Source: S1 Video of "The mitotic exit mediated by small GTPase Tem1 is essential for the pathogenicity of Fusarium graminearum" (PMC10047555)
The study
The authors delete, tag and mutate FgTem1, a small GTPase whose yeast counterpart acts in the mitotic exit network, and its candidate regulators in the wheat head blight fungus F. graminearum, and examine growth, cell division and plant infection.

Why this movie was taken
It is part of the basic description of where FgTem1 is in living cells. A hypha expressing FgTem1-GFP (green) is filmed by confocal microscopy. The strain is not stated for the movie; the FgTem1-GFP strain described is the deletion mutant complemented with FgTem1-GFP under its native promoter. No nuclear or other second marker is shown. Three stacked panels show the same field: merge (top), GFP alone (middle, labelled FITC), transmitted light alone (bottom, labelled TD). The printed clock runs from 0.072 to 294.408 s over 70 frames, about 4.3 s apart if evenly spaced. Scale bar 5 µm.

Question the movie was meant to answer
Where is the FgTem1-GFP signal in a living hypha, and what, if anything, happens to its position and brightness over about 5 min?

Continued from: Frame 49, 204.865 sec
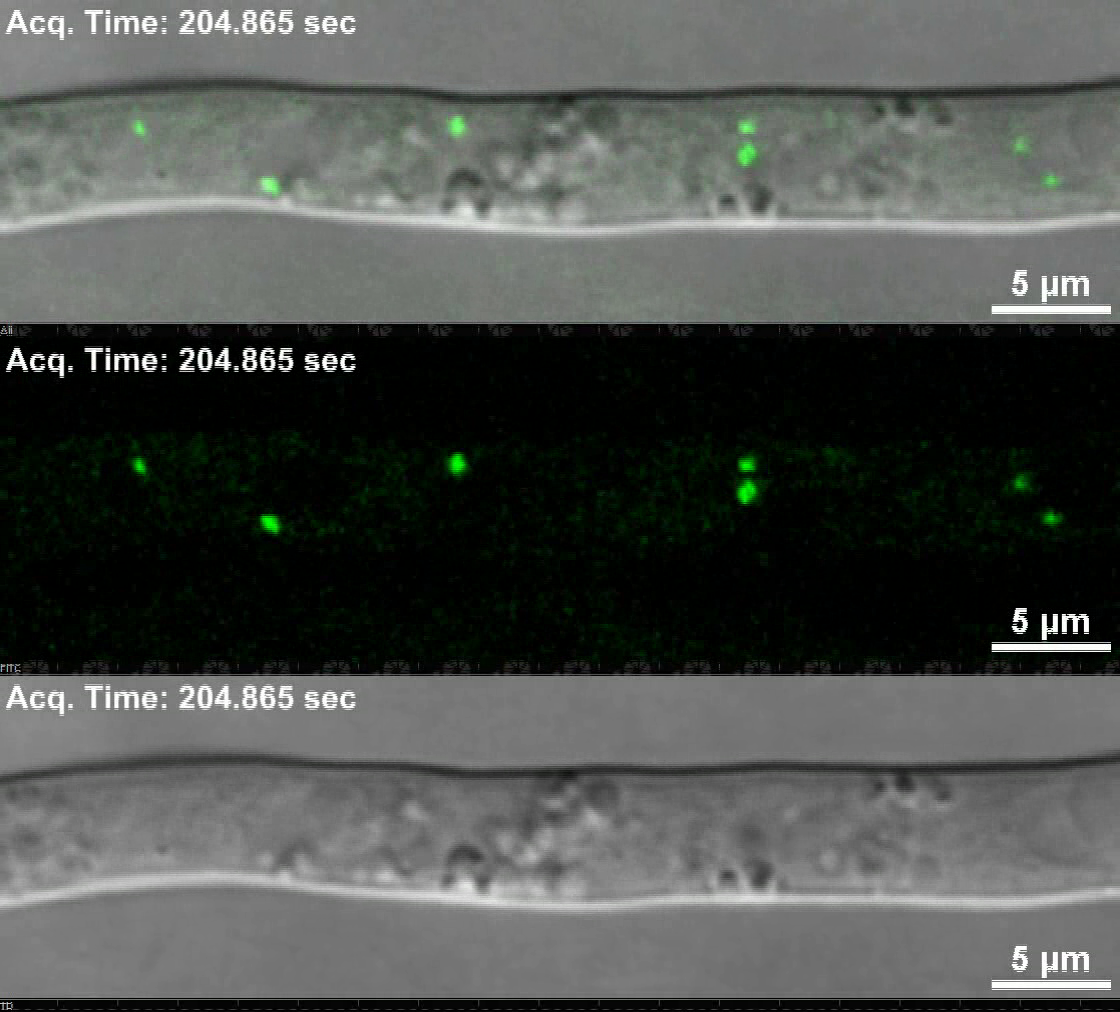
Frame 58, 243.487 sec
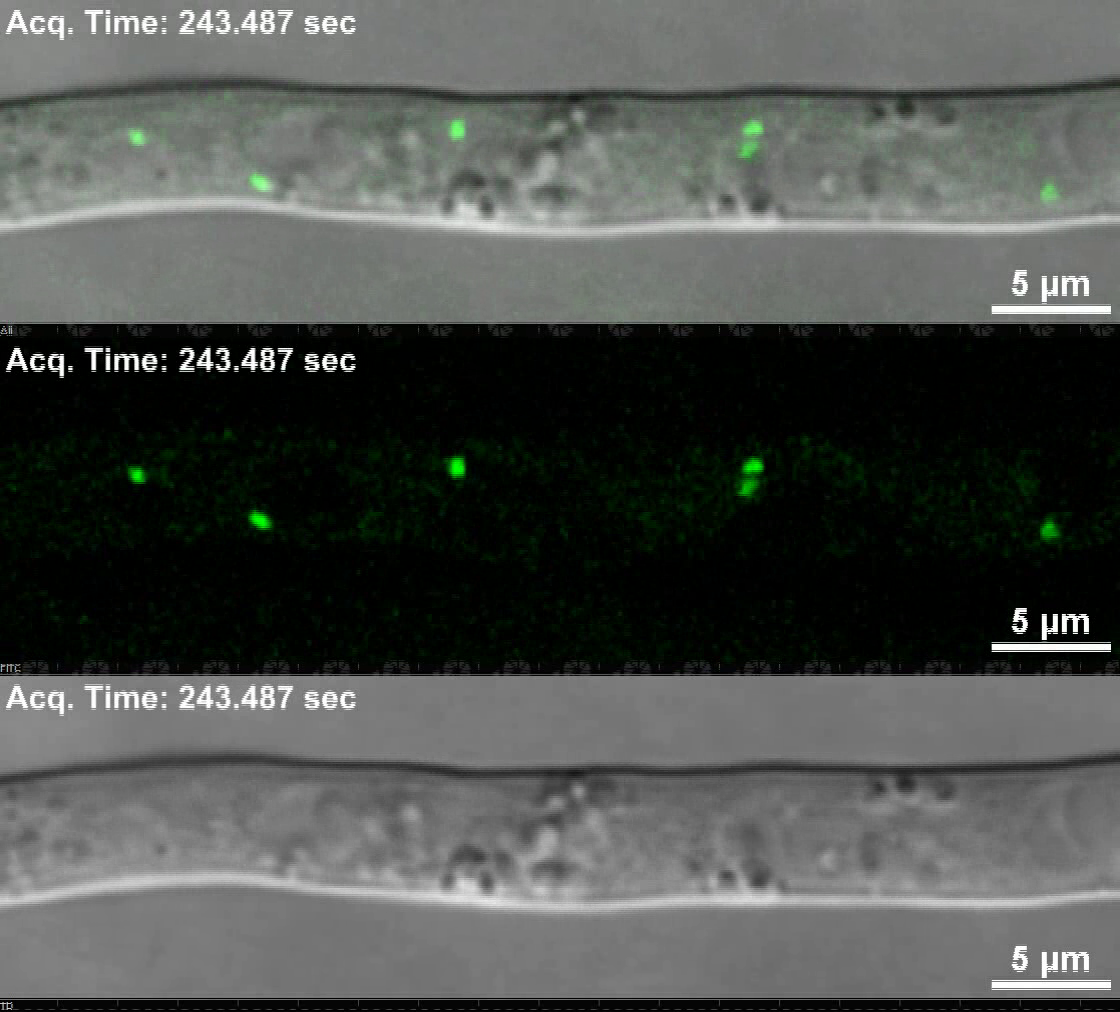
FgTem1 stays on both members of the fourth pair, but their separation does not continue. They remain roughly 0.9–1.2 µm apart until 239 s and finish near 1.0 µm with a slight tilt, so steady anaphase elongation is unlikely. A short, stable spindle or paired spindle pole bodies on a turning nucleus both still fit. The brighter member also changes: the one deeper in the hypha leads at first, its neighbour from about 226 s. Budding yeast Tem1 becomes asymmetric between the poles in anaphase (PMC4450052), but this reversal argues against a fixed asymmetry here and more simply suggests tilt in depth.

The fifth body moves about 0.9 µm toward the nearby wall by 231 s, then returns partway, as a tethered body pulled transiently would, and it dims to about half its display brightness by 235–239 s. Its partner fades into haze and is essentially lost by 226–231 s, probably out of plane. The first and second shift about 0.4 µm, mainly before 214 s, while the middle focus barely moves even as nearby granules rearrange, so organelle movement does not carry it along. No septal FgTem1 ring forms.

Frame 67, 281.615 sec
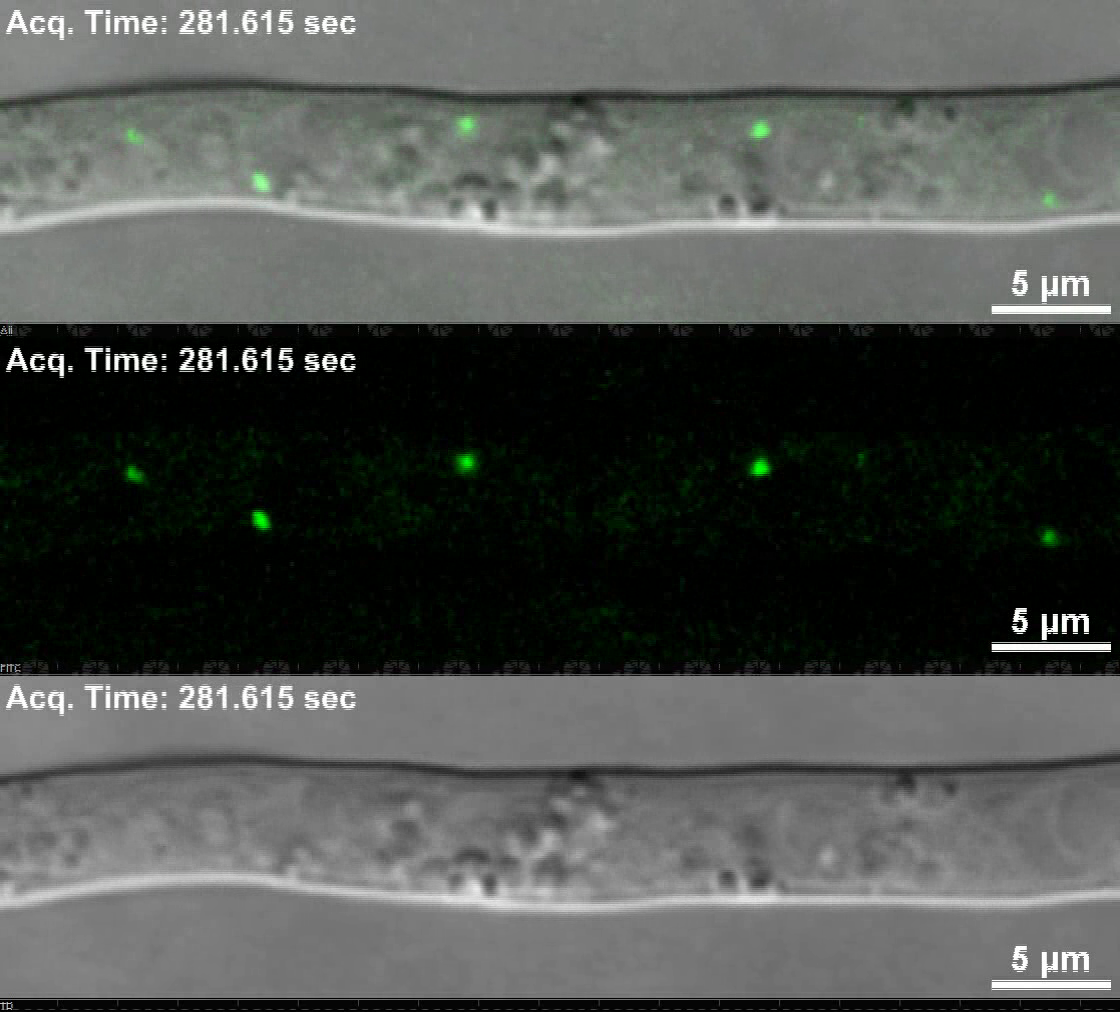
FgTem1 stays on its bodies, but the fourth pair collapses into a single focus in projection, which gives no support to continuing spindle elongation. The two bodies stand about 1.2 µm apart and almost straight across the hypha at 248 s, and 0.7–0.9 µm apart at 252–256 s. They then turn obliquely at 260 s and nearly along the hypha at 265 s, as the member nearer the upper wall fades to a faint lobe, and from 269 s a single compact focus remains. This rotation, and a final focus no larger than one body, suggest that the linked pair turns until one member overlaps the other or leaves the optical section. That supports my earlier suggestion that the widening reflected tilt. Loss of FgTem1 from one member remains possible; a spindle pointing along the viewing axis cannot be excluded, but true fusion of two spindle pole bodies would be unexpected.

The middle and fourth foci each drift about 0.4 µm along the hypha in the same direction. The fifth body stays dim and shifts little, and its partner shows only as a faint haze at 260 s. The first and middle foci also end dimmer, while the second and fourth remain bright. Drift in depth with some bleaching fits this better than coordinated FgTem1 release. No septal ring appears.

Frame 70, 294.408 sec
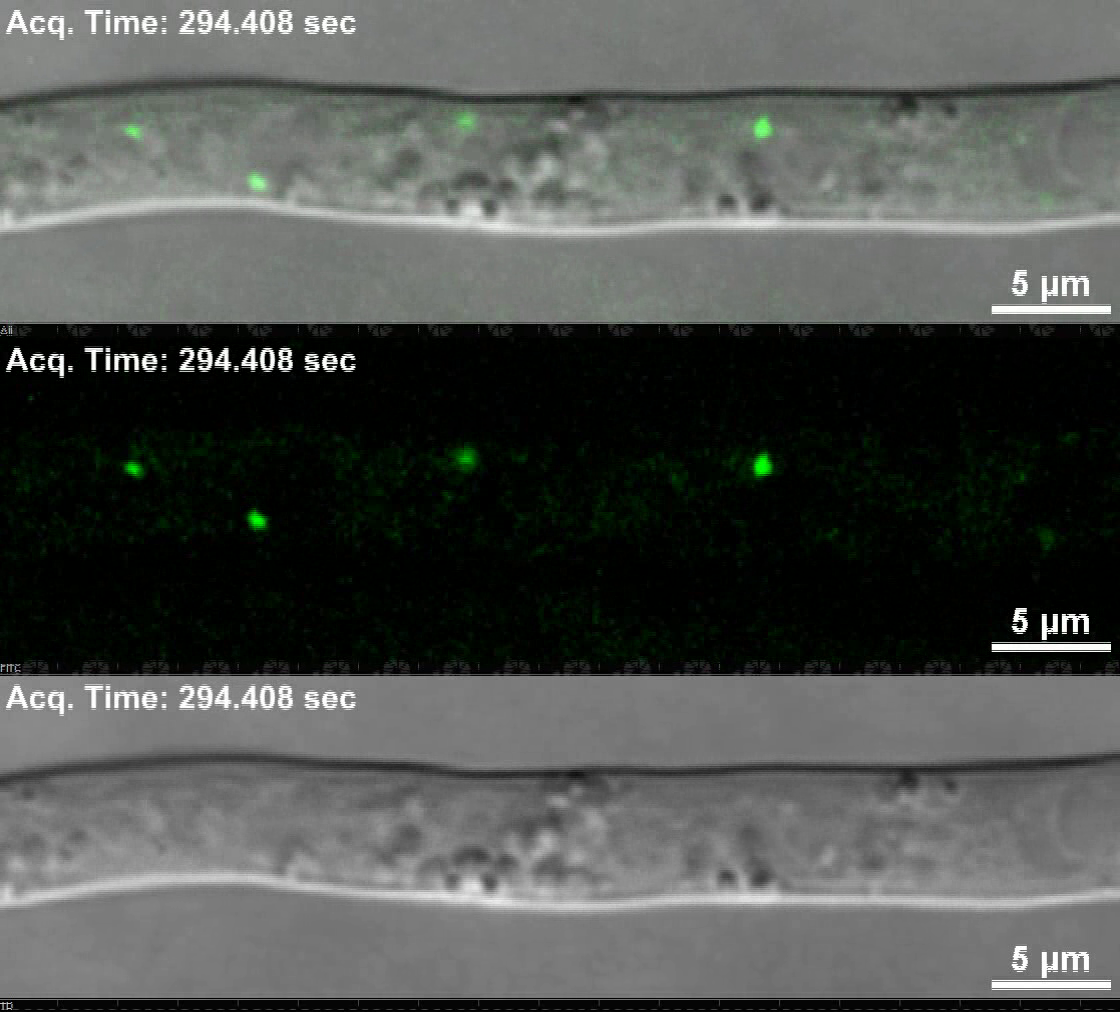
FgTem1 ends the recording still concentrated on discrete bodies that are jostled individually. The first focus moves about 0.7 µm toward the upper wall by 290 s, brightens, then returns most of the way. Its recovery favours movement in depth over FgTem1 release for its earlier dimming. The fifth dims abruptly by 286 s without moving in plane and persists as a faint patch, while the middle blurs from 290 s. Bleaching alone should not strike foci so unequally, so depth movement is again likelier, though partial loss from the fifth remains possible.

The fourth stays bright and merged, but lengthens slightly at 290–294 s, as an overlapping pair turning back would; the two bodies do not clearly resolve.

Over about 5 min, FgTem1 shows no septal ring, fast runs or coordinated release; the middle and fourth bodies only creep about 1.5 and 1.2 µm along the hypha in the same direction. Stable docking on spindle pole bodies is the best fit, but needs nuclear or pole markers. The foci alone do not report GTP loading, although in the rice blast fungus a dominant-negative Tem1 loses its puncta (PMC13157382).

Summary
FgTem1 is probably held at spindle pole bodies, the microtubule-organizing centres where its budding yeast counterpart controls mitotic exit and where Tem1 of the rice blast fungus coincides with a pole marker (PMC13157382). Throughout the recording, FgTem1-GFP is concentrated in a few compact foci above a faint cytoplasmic haze. Four sites are distinct at the start; the one called the second focus sharpens from a blurred patch by 13–17 s. A dimmer neighbour of the fifth focus comes and goes. The foci shift by tenths of a micrometre at different times, never faster than about 0.2 µm/s, while larger granules nearby mostly hold still, so microtubules may be tugging each one separately.

The fourth focus is two dots about 0.7–0.8 µm apart at 4, 17 and 102 s. It turns crosswise by 128 s, widens to about 1.2 µm at 205 s, then turns back toward the hyphal axis and merges in projection by 269 s. A linked pair rocking in depth explains this better than an elongating spindle. The middle focus blurs at 154–166 s and re-forms by 188 s, which also fits movement in depth. No anaphase-like separation, septum or septal FgTem1 ring appears.

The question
The movie answers this partly. FgTem1-GFP clearly lies in discrete cytoplasmic foci, with weak diffuse signal and no continuous membrane or septal signal (0, 73, 166, 243 and 294 s). The foci persist and wander slowly; comparing first and last frames, the middle drifts about 1.5 µm and the fourth about 1.2 µm along the hypha. Brightness changes unequally and sometimes reversibly: the middle focus fades at 166 s and is bright at 243 s, and the fifth dips and partly recovers at 158–166 s but is faint at 294 s. The haze loses more than half its signal within about 2.5 min, so bleaching does occur, and the brightest foci sit near the display ceiling, which could hide modest losses. Coordinated release is unsupported, but a single optical section cannot exclude some exchange. Spindle pole identity remains inferred.

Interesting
First, the fourth focus is probably two linked bodies, perhaps duplicated spindle pole bodies or a short spindle. I am fairly confident there are two, but unsure of the mitotic stage. Z-stacks with pole, tubulin and histone markers would decide.

Second, the middle and fourth foci drift the same way, whereas the first and second show little net movement along the hypha. They do not move in step: most of the middle's shift comes before about 110 s and the fourth's after about 95 s, so their spacing varies between 11.8 and 12.9 µm. Separate pulling on neighbouring nuclei fits this better than joint migration. Confidence is moderate for the drift and low for the cause. Longer imaging with labelled nuclei, then microtubule depolymerization or dynein loss, would test it.

Third, rounded compartments roughly 3–3.5 µm across exclude the GFP haze beside the second, fourth and fifth foci throughout the movie, each with its focus at the edge; the one beside the fifth also shows as a smooth body in transmitted light. H1-GFP nuclei in a companion movie of this fungus are about 3.5–4 µm long and 2 µm wide, so these could be nuclei with FgTem1 docked on the envelope, though the gaps look rounder and vacuoles would also exclude GFP. Confidence is moderate that the pairing is real and lower that these are nuclei. Nuclear-envelope and vacuole markers would distinguish them.

